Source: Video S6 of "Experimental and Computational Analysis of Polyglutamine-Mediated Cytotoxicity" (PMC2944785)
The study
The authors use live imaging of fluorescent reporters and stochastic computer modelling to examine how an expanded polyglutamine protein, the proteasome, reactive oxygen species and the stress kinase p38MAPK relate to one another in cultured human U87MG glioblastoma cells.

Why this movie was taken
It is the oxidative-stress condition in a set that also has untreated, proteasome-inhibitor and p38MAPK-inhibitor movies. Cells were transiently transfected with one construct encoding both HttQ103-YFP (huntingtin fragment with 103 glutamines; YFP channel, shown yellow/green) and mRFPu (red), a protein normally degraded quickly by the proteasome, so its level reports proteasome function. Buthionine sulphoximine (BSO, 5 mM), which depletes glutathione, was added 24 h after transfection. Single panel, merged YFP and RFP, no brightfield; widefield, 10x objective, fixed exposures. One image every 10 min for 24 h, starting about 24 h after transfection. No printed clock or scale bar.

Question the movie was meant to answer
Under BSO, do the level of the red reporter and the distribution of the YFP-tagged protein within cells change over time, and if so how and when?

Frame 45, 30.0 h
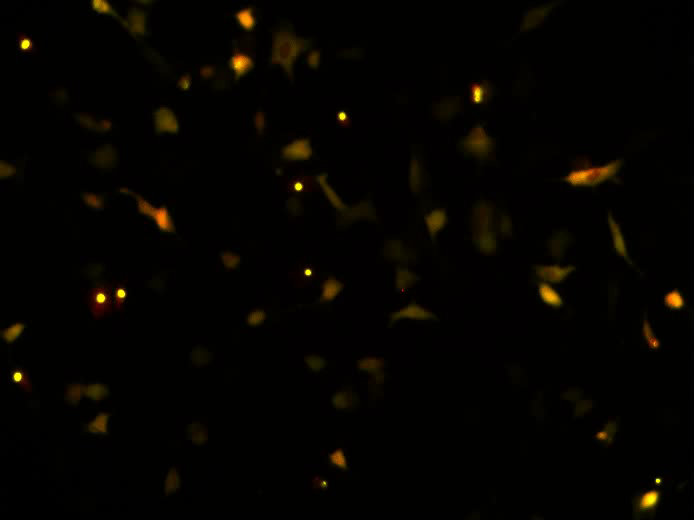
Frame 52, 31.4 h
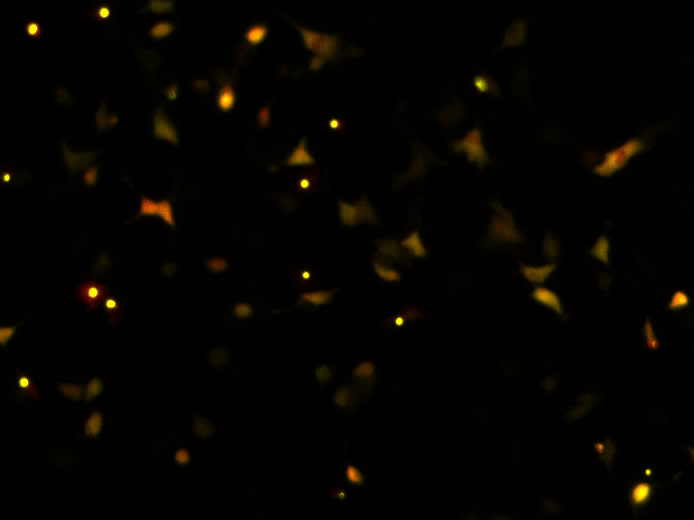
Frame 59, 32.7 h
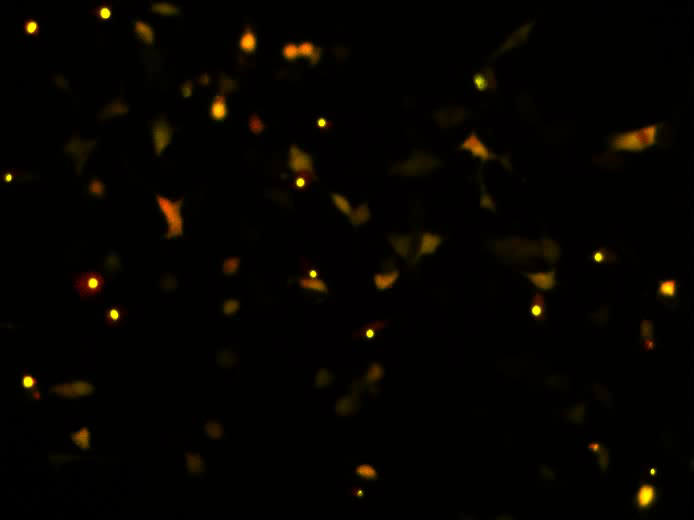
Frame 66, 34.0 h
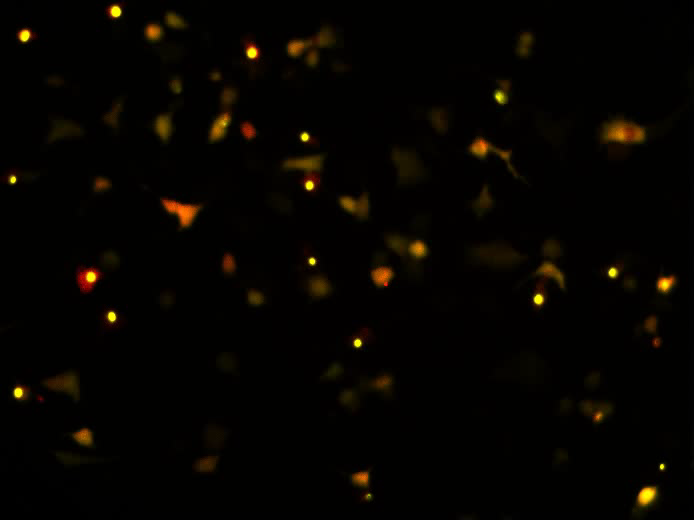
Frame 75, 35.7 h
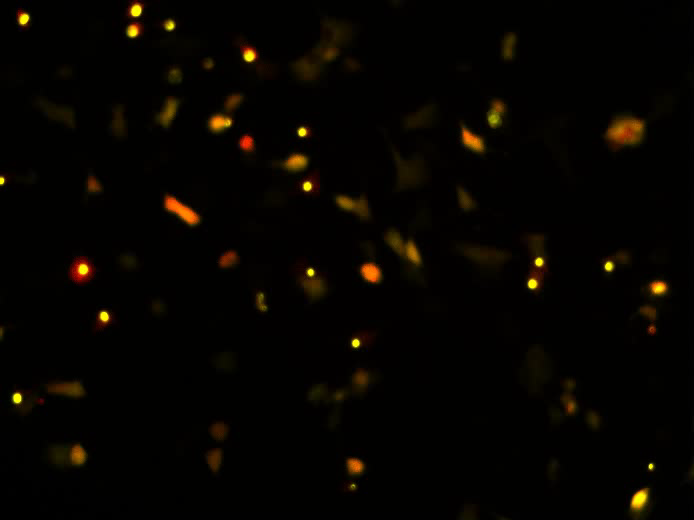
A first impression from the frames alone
Very high mRFPu, low HttQ103-YFP and no inclusion to the end. Frames: a dim cell becomes steadily mRFPu-dominated from about 28.7 h, is intense by about 36 h, becomes nearly spherical around 40.4 h and stays high without a visible focus to 48.0 h. Its area did not shrink enough to explain the rise (notes). Both proteins come from one construct, so a strong mRFPu rise with little YFP gain points to a post-transcriptional difference. Inference: a strong degradation failure that does not by itself cause aggregation, or too little HttQ103 to nucleate. The rounded, nearly static end state may also be an arrested or pre-death state.

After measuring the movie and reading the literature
One compact cell reddens strongly without forming a clump
Under a drug that weakens antioxidant defences, one shrunken glioblastoma cell built up a very large amount of a normally short-lived red protein while its huntingtin fragment stayed modest, and it formed no visible clump by the end of the recording, as most cells with similar huntingtin levels also did not.

Does failure to clear a proteasome reporter necessarily lead to a polyglutamine inclusion? Three tests that would decide the cause here, reporter half-life, an independent proteasome probe and a viability dye, cannot be run on a movie. A fourth, whether compaction generally precedes reddening, was run and came out against that idea.

What is seen is one cell. Between frames 31 and 70 (27.4-34.7 h) its red rises about sevenfold, unclipped and at constant area, while yellow doubles. It is the reddest inclusion-free peak in four of four BSO frames tested, with no yellow focus to 48 h. Two corrections apply: red is clipped from about 35.7 h, so the plateau is a display limit, and YFP ends about fourfold up, partly perhaps from bleed-through.

Video S5 is the same field in phase contrast. This cell was compact and phase-bright before its steep red rise and did not visibly lyse by the end. But that order held in only 6 of 14 distinct red inclusion-free tracks, and phase-bright cells were significantly redder in only 5 of 10 frames, uncorrected.

The missing inclusion is ordinary. At similar YFP, 20 of 24 diffuse peaks at frame 45, 14 of 22 at frame 70 and 9 of 11 at frame 105 also formed none by the end. The YFP dependence itself is plain at frame 45 (4 of 24 against 13 of 26) but weak at frame 70 (8 of 22 against 9 of 20). Nor do red cells as a group stay free of inclusions: 8 of 13 and 9 of 17 diffuse red peaks later showed bright YFP. One cell therefore does not show that degradation failure and aggregation are uncoupled.

Red inclusion-free peaks were commoner with BSO and proteasome inhibitor than in untreated or p38-inhibited fields, but no independent movie gave a second such cell followed to the end; the best candidate left the frame.

Reporter accumulation through lost degradation remains the likeliest cause, and is inferred. mRFPu is IRES-driven, so altered translation is a live rival.

The source paper already reports more mRFPu under BSO without more inclusions; its plotted BSO cell does form one. The nearest earlier work, single-neuron mRFPu imaging, I know only through reviews, since the original could not be opened. What is left as new is a single worked example with its morphology, so I score it low.

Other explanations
1. True uncoupling, nucleation blocked in this cell (10%). For: reddest inclusion-free cell. Against: n=1; matched-YFP cells mostly lack inclusions anyway; movie ends at 48 h. Of diffuse red peaks, 8 of 13 (f75) and 9 of 17 (f98) later gave bright YFP, so high red does not generally stay inclusion-free.
2. Translation shift favouring IRES-driven mRFPu in a stressed cell (15%). For: mRFPu sits behind an IRES (Fig 2A). Against: YFP still rises 2-4x. Untested.
3. Stable red in lysosomes, or YFP dimmed by acid in a dying cell (10%). For: compact cell; YFP pH sensitivity (established knowledge). Against: red fills the cell evenly at this resolution and YFP rises. Untested.
4. Artefact: autofluorescence, bleed-through, compaction, focus, splice (under 5%). Against: progressive unclipped rise, constant area, no duplicated frames, many phase-bright cells not red. The plateau after 35.7 h is partly artefact (clipping).
Morphology as a general cause of reddening came out against: see tried_and_rejected.

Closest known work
Nearest opened: PMC2944785 (source): same movie, reporter rise without extra inclusions as averages. Left as new: one worked single-cell example with its phase-contrast history.
PMC3462393 (opened): review describing Mitra 2009, single neurons with mRFPu and huntingtin, less impairment and better survival with IBs, impairment just before IB formation. Same: single-cell reporter rise with diffuse huntingtin. Differs: neurons, no BSO. Mitra 2009 itself, PMC2640959, could not be opened.
PMC4179678 (opened): review; dispersed species impair the UPS, IB formation correlates with recovery.
PMC2662425 (opened): GFPu does not correlate with inclusions in R6/2 neurons; brain sections, no reporter rise. Cites Bennett 2005 (not opened).
PMC549549 (listing only): BSO in HT22 cells, no degradation reporter seen in the listing.

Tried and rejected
- Compaction first as a general rule: against. Phase-bright before red in 3 of 10 (from f75) and 4 of 7 (from f110) tracks, 6 of 14 distinct; median phase percentile 0.43 and 0.64.
- Phase-bright cells are redder: mixed. Rank correlation p<0.05 in 5 of 10 frames (50, 60, 98, 110, 120), rho 0.10-0.45, medians level at f140. Fraction with red/yellow>1: p<0.05 in 4 of 10 frames (30, 50, 60, 110). No correction for ten frames; same cells recur.
- Red cells stay inclusion-free: against. 8 of 13 and 9 of 17 later gave bright YFP.
- Target is the only inclusion-free red cell: against. 5 of 13 (f75) and 8 of 17 (f98) peaks did not cross threshold, a few still bright red at f140.
- Following the S4 cell: left the frame.
- Splices or duplicates: none. Compaction raising red: area constant. Bleed-through as all of the YFP rise: too small, though a share is possible.
- Recovering clipped red by fitting: residuals 12-18 units, not trusted.
All automatic tracks can hop between neighbours; counts in checks are approximate.

